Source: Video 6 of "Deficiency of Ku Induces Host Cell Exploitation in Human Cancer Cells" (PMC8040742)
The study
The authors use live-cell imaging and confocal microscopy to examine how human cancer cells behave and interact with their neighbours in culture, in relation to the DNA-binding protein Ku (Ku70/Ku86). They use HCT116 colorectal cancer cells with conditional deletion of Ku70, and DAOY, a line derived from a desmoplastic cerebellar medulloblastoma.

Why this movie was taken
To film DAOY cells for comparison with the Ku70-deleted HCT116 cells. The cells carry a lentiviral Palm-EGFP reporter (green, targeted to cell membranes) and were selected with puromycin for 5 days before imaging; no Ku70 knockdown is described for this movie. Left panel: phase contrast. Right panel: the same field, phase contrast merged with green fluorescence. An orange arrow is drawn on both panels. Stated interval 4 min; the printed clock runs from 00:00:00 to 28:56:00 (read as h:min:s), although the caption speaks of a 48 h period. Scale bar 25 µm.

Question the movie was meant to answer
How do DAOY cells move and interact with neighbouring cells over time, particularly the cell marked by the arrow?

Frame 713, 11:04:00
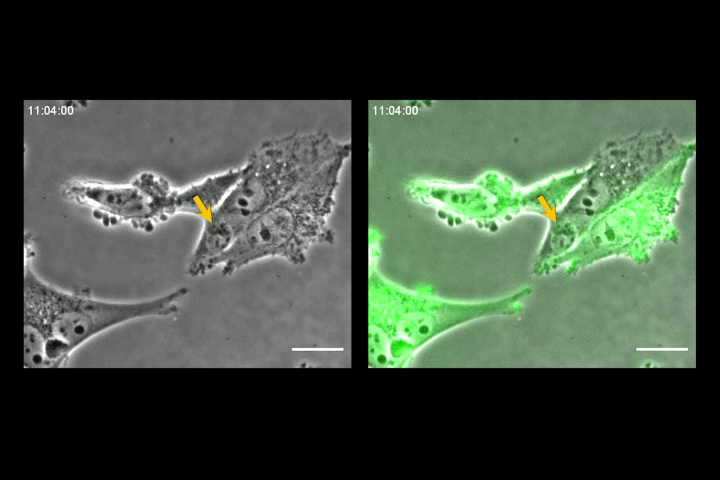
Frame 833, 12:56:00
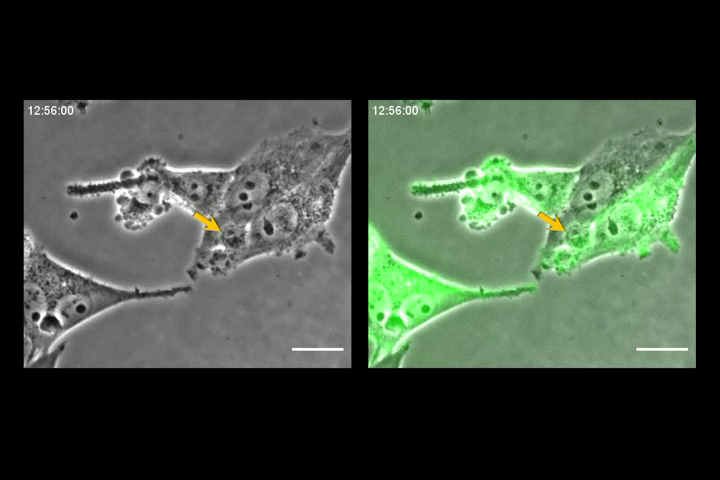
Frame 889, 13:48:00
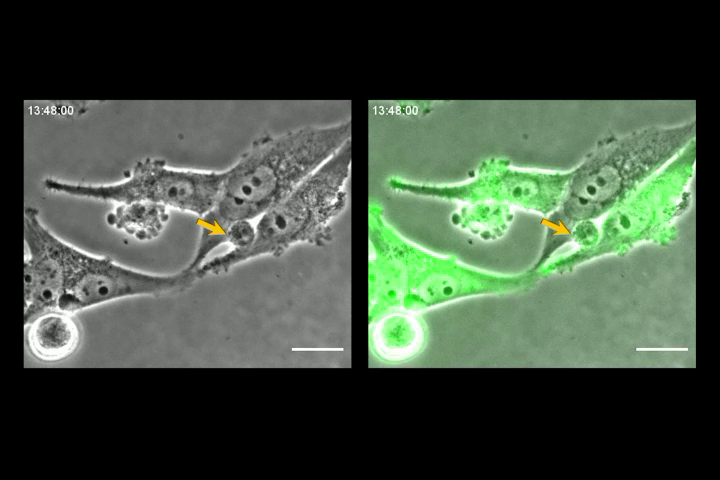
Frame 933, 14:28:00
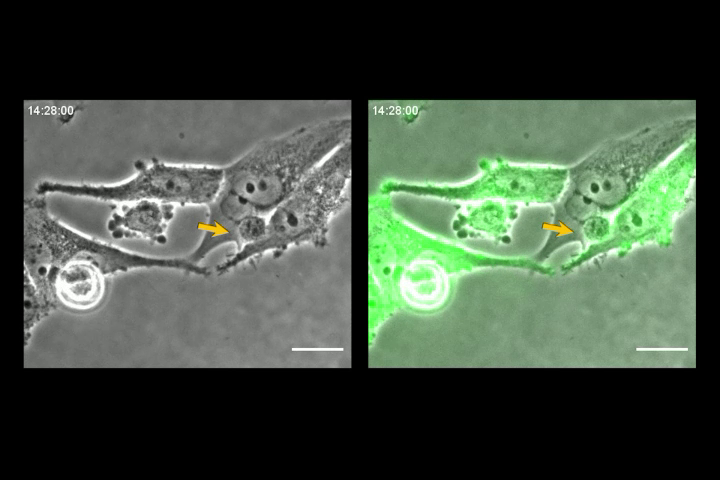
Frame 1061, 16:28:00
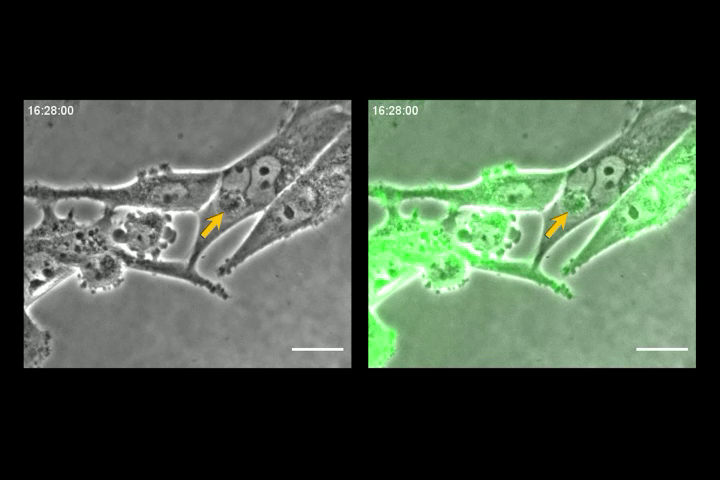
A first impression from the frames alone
Possible second, unarrowed cell-in-cell structure or large membrane-rich vacuole in the reporter-rich lower cell. From 10:40 a rounded-to-wedge inclusion, about 10 µm across, sits against the lower cell's nuclear profiles. Its content is more Palm-EGFP-rich than the surrounding cytoplasm and a phase-bright crescent caps it, most clearly at 11:04, 11:32 and 12:56. It keeps its place next to the nucleus as the cell moves, and an EGFP-dense patch is still beside the nucleus at 17:20 to 17:28. Only an earlier frame edge may have hidden it, so its start is unknown. A crescent of clear space around a membrane-rich body is what an entotic or phagocytic vacuole looks like in other cultures, and it is a clearer rim than the arrowed body ever shows. The notes do not describe it. Overlapping edges of two adjacent bright cells, with a small gap between them, could give the same picture, because more than one nucleus lies there. An autophagic or endosomal vacuole is also possible.

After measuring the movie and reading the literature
Unmarked dense inclusion beside nuclei of a medulloblastoma cell
In one cultured brain-tumour cell that the authors did not mark, a dense object about 10 by 6 micrometres sits in a bright-rimmed notch between two nuclei for at least seven hours; it is too small to be a whole cell and may be the remains of something swallowed, but this was not tested.

What cannot be said comes first. No test for a membrane, DNA or lysosome was possible, entry was not filmed, and the one enclosure test I could run did not show a closed rim. The count is one object in one cell.

The object itself is real. In the bright lower-left cell a phase-dark wedge sits in a notch between two nuclear profiles, capped by a white crescent. It is clear from 10:28-10:40 to 17:28, about seven hours, with one stretch partly hidden by a dividing neighbour. Its core is 9-10.7 by 5.1-6.8 µm.

The crescent is stronger than an ordinary halo at first. A strong rim covers 39-72% of directions around the object to frame 877, against 0-42% around other dark spots, mostly nucleoli. But the rim is never complete, and at 1085-1125 the weak rim overlaps these controls. I withdraw my earlier statement that it is then ringed.

The green claim is weak. Much of the cytoplasm is clipped, and the display makes dark things look greener and white things green-free. The core exceeds nucleoli (160-178 against 116-158), but dark cytoplasmic granules are close, at 138-162, and partly clipped.

What is it? It is smaller than the nuclei and shows no nucleus or movement of its own, so an intact inner cell is unlikely. An engulfed fragment or digested remnant in a vacuole is my best guess, at about one half. A self-made vacuole with dense content, or a pocket between two cells, remain open. The second gained weight: at 01:48-02:00, with nearly the whole cell in view, I see neither inclusion nor a clear second nucleus. Later uptake would explain the inclusion, but a second cell moving in could explain both. The long persistence and lack of a visible border speak against a pocket.

One of three other DAOY movies has a similar unmarked body (Movie 7); none was noticed in Movie 8 or among unmarked cells of Movie 9, by coarse viewing.

The authors print the object unmarked in Supplementary Figure S4C, D, G and H, and the captions follow only the arrowed cell. Their Figure 4C shows a similar-looking Palm-EGFP-ringed body in a fixed cell. The nearest outside work describes remnants lasting over 24 h in A431 and MCF7 entosis. What is left as new is one unproven example in live DAOY cells.

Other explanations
1) Pocket between two abutting or overlapping cells, about 0.25 (raised). For: two nuclei appear where one was seen early, rim incomplete, a neighbour crosses at 1021-1073. Against: hours of persistence before that neighbour arrives, no border seen, and a gap should look medium-grey, not dark.
2) Self-made autophagic, endosomal or macropinocytic vacuole with dense content, about 0.2. For: juxtanuclear site; Fig. 4C has a Palm-EGFP-outlined, pERM-filled body in a nuclear notch. Against: plain macropinosomes are phase-lucent (PMC6169148, abstract only).
3) Intact living inner cell, below 0.05: 9-11 by 5-7 µm, no nucleus or own movement seen.
4) Pure halo or display artefact, below 0.05: object persists for hours and appears in supplementary stills; crescent exceeds nearly all nucleolar halos early. The green contrast is display-distorted.

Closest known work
Nearest: PMC5624876 (opened, passages). Entosis in adherent A431 and MCF7, five stages; inner cell shrinks to a remnant, last stage over 24 h; host nuclei crescent-shaped. Same appearance as a late stage; differs in line and in entry being followed (13 MCF7 cells, 9 degraded, 4 exited).
PMC8040742 (source, opened): Fig. 4C, similar body in a fixed DAOY cell.
PMC6695441 (opened, passages): 21 normal lines engulf killed cells, and it cites the same for cancer cells; needs an intact inner nucleus, which is not seen here.
PMC4484459 (opening of abstract only): 1-10 µm oncosomes shed from blebs. PMC7822940 (opening only): pH in cell-in-cell vacuoles.
Left as new: only one unmarked, unproven example in live DAOY cells.

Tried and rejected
The lower-right bright cell: nothing fits there but the arrowed body. Green-minus-red map as direct evidence: rejected for clipping, replaced by controls. Closed-ring claim for 1085-1125, made by eye in my first draft: withdrawn after the rim test. Shrinkage: not separable from pose and threshold. Tracking failed at frame 901 when the rounded cell overlapped. Re-appearance at 1257-1269: not linkable. The search on DAOY cell-in-cell or macropinocytosis returned no DAOY report among its hits, which is not proof of absence.

